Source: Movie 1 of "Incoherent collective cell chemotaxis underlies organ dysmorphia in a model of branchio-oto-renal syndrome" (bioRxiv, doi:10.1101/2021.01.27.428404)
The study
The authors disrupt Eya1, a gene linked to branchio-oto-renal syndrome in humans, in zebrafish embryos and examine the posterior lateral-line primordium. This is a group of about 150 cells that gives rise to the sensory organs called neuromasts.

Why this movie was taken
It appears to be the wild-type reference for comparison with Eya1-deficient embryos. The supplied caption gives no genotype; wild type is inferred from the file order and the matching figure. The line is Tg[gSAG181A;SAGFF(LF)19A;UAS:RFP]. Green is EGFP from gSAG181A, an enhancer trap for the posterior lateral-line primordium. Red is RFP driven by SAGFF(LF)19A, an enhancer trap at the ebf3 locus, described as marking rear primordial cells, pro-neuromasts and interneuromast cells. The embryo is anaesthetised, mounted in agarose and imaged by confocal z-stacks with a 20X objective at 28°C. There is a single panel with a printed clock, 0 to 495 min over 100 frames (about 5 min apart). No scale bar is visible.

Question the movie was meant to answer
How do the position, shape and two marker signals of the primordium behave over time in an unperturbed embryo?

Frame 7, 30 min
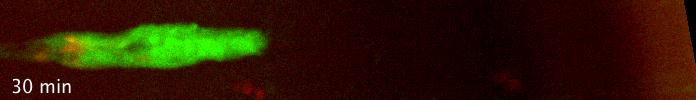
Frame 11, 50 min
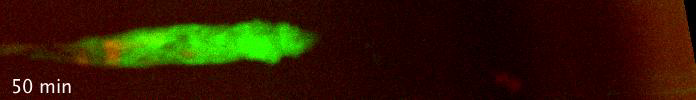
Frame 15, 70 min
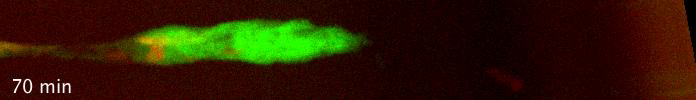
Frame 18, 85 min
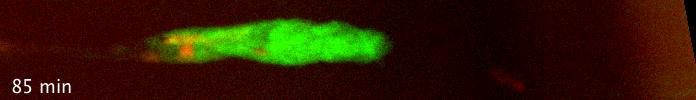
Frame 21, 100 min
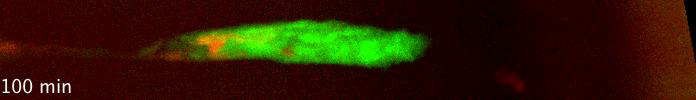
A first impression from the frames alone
A small RFP-positive patch lies beside the future split more than two hours before the group divides. The frames show a dim RFP patch well ahead of the main rear RFP cells from about 25-30 min, often beside an EGFP-poor area. The transient waist at 70 min, the waist at 125-155 min and the lasting neck at 185-225 min all form just behind it, and it leaves with the front mass (240-335 min). The background describes RFP as a rear, pro-neuromast and interneuromast marker, so an isolated focus inside the EGFP-bright group is not simply 'the rear'. Inference: cells at the rear of the next unit switch on ebf3-locus activity early, so deposition boundaries are set before shape changes. Gal4/UAS delay would place promoter activity even earlier. Alternatives are mosaic UAS expression or one clone that happens to sit there.

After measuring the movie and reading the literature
Early red patch rides just ahead of split
In the one wild-type zebrafish embryo filmed, a small red-marked patch lay just ahead of the place where the migrating cell group later split, but the paper already plots it, shallow waists behind it were there almost from the start, and one patch at one split cannot show that it marks or sets the border.

What cannot be tested comes first. There is one wild-type movie with one split, so repetition across embryos or deposits is untested, as are promoter activity, clone identity and cause. One test that could be run, whether the patch precedes shape change, came out against the idea.

As the lateral-line primordium crawls tailward it sheds clusters of cells. The first reader saw a small RFP-positive patch ahead of the main red rear cells, near where the group later divides, and proposed that ebf3-locus activity marks the border before shape changes.

The patch is real. It is followed from frame 1 to about 68; forward and backward tracks agree in 52 of 57 frames, the misses falling where it is faintest. It beats every equal-sized window ahead of it in 50 of 50 testable frames. It stays on the lower flank and goes with the front mass.

The details weaken the inference. The patch is already present at 0 min, so its onset is not filmed. Waists lie behind it in frames 4-8 and 12-18, then relax; at frame 1 the only waist is ahead of it. The lasting waist starts at frame 24, 2-3 um behind the patch. A random position would fall that close in 2-4% of cases, but this is a post hoc choice in one embryo, and by frames 38-42 the figure is 25-28%. The distance grows to 51 um, and a dimmer red focus lies between patch and neck. Brightness follows the main rear RFP up to frame 42, then falls while the main signal does not.

The Eya1 crispant movie makes no deposit. Its mass holds weaker red signal, with foci of 15-29 grey levels late on against up to 113 for the patch. It is no wild-type replicate, and a red focus there foretells no split.

The paper already shows these cells. Fig. 3C contains the patch, Fig. 3E plots it as a thin orange line, and the legend says a few 19A:RFP cells remain in the trailing edge after deposition. PMC11459259, the published version, repeats this. What is left is only the back-track and the distances.

My reading (inference, about 55%) is uneven early RFP in rear flank cells of the next unit, in a tissue where protoneuromasts already stand in series (PMC12190404). Fig. 3B, with graded RFP but no isolated focus, supports this only partly. Variegated UAS expression in a chance clone (about 30%) is not excluded. A hair-cell progenitor (about 10%) is less likely because the patch is lateral. A boundary-setting role has only position in its favour.

The decisive test is ebf3a in situ hybridisation and tracking in several wild-type embryos through several deposits. For now this is a real, already plotted, ordinary feature of one embryo.

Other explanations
1. Mosaic or variegated UAS:RFP in a clone lying near the border by chance, about 30%. For: RFP is patchy throughout, UAS variegation in zebrafish is documented (PMC9928119), the patch is cell-sized and isolated, n=1, and chance proximity is 25-28% at the neck stage. Against: 2-4% at waist onset; second dim focus nearby; parallel brightening to frame 42. Not excluded.
2. Hair-cell progenitor of the next rosette, about 10%. For: deltaA foci, one or two per unit (Fig. 5E); ebf3a cited in neuromast hair cells (PMC12239631); 14-25 um from the rear tip; possible division at frame 58. Against: on the lower flank in all 26 sampled frames (0.71-1.0), not central, though this is a projection.
3. ebf3-locus prepattern that instructs the split, about 3%. For: position only. Against: waists from frame 4, variable distance, no perturbation.
4. Artefact or passenger cell (autofluorescence, debris, macrophage), about 2%. Against: moves with the tissue while the fixed object near x=500 does not; 50 of 50 control frames.

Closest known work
Nearest: PMC11459259 (opened, passages), the published version of this work. Same: the same cells and kymograph, with the same legend sentence on 19A:RFP cells left in the trailing edge. Left as new: only the back-track of the patch to frame 1 and its distances to the waist, in one embryo.
PMC12190404 (opened, passages): protoneuromasts form in series and mature before deposition; no 19A marker.
PMC7688310 (opened, passages): rosette cells become neuromasts, others become interneuromast cells; different marker.
PMC12239631 (opened, passages): ebf3a cited in neuromast hair cells, fewer neuromasts in ebf3a mutants; no primordium time-lapse in the passages read.
PMC9928119 (opened, passages): UAS variegation in zebrafish; supports the mosaic rival.
PMC12190344, PMC13405218 (abstracts only): Fgf prepattern and mechanics set rosette number and size.

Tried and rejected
Bleed-through or masking by EGFP: rejected as the cause. Stationary autofluorescent object: rejected. Tracker locking onto something else: forward and backward tracks agree in 52 of 57 frames. Onset at 25-30 min: rejected. Fixed patch-to-neck distance: rejected. Patch as the rearmost RFP: rejected. Acquisition or processing steps near frames 15-16 and 22-23 alter the left-hand trail; the patch track runs through them. My automatic 'red tip' measure underestimated the faint stripe and was not used.

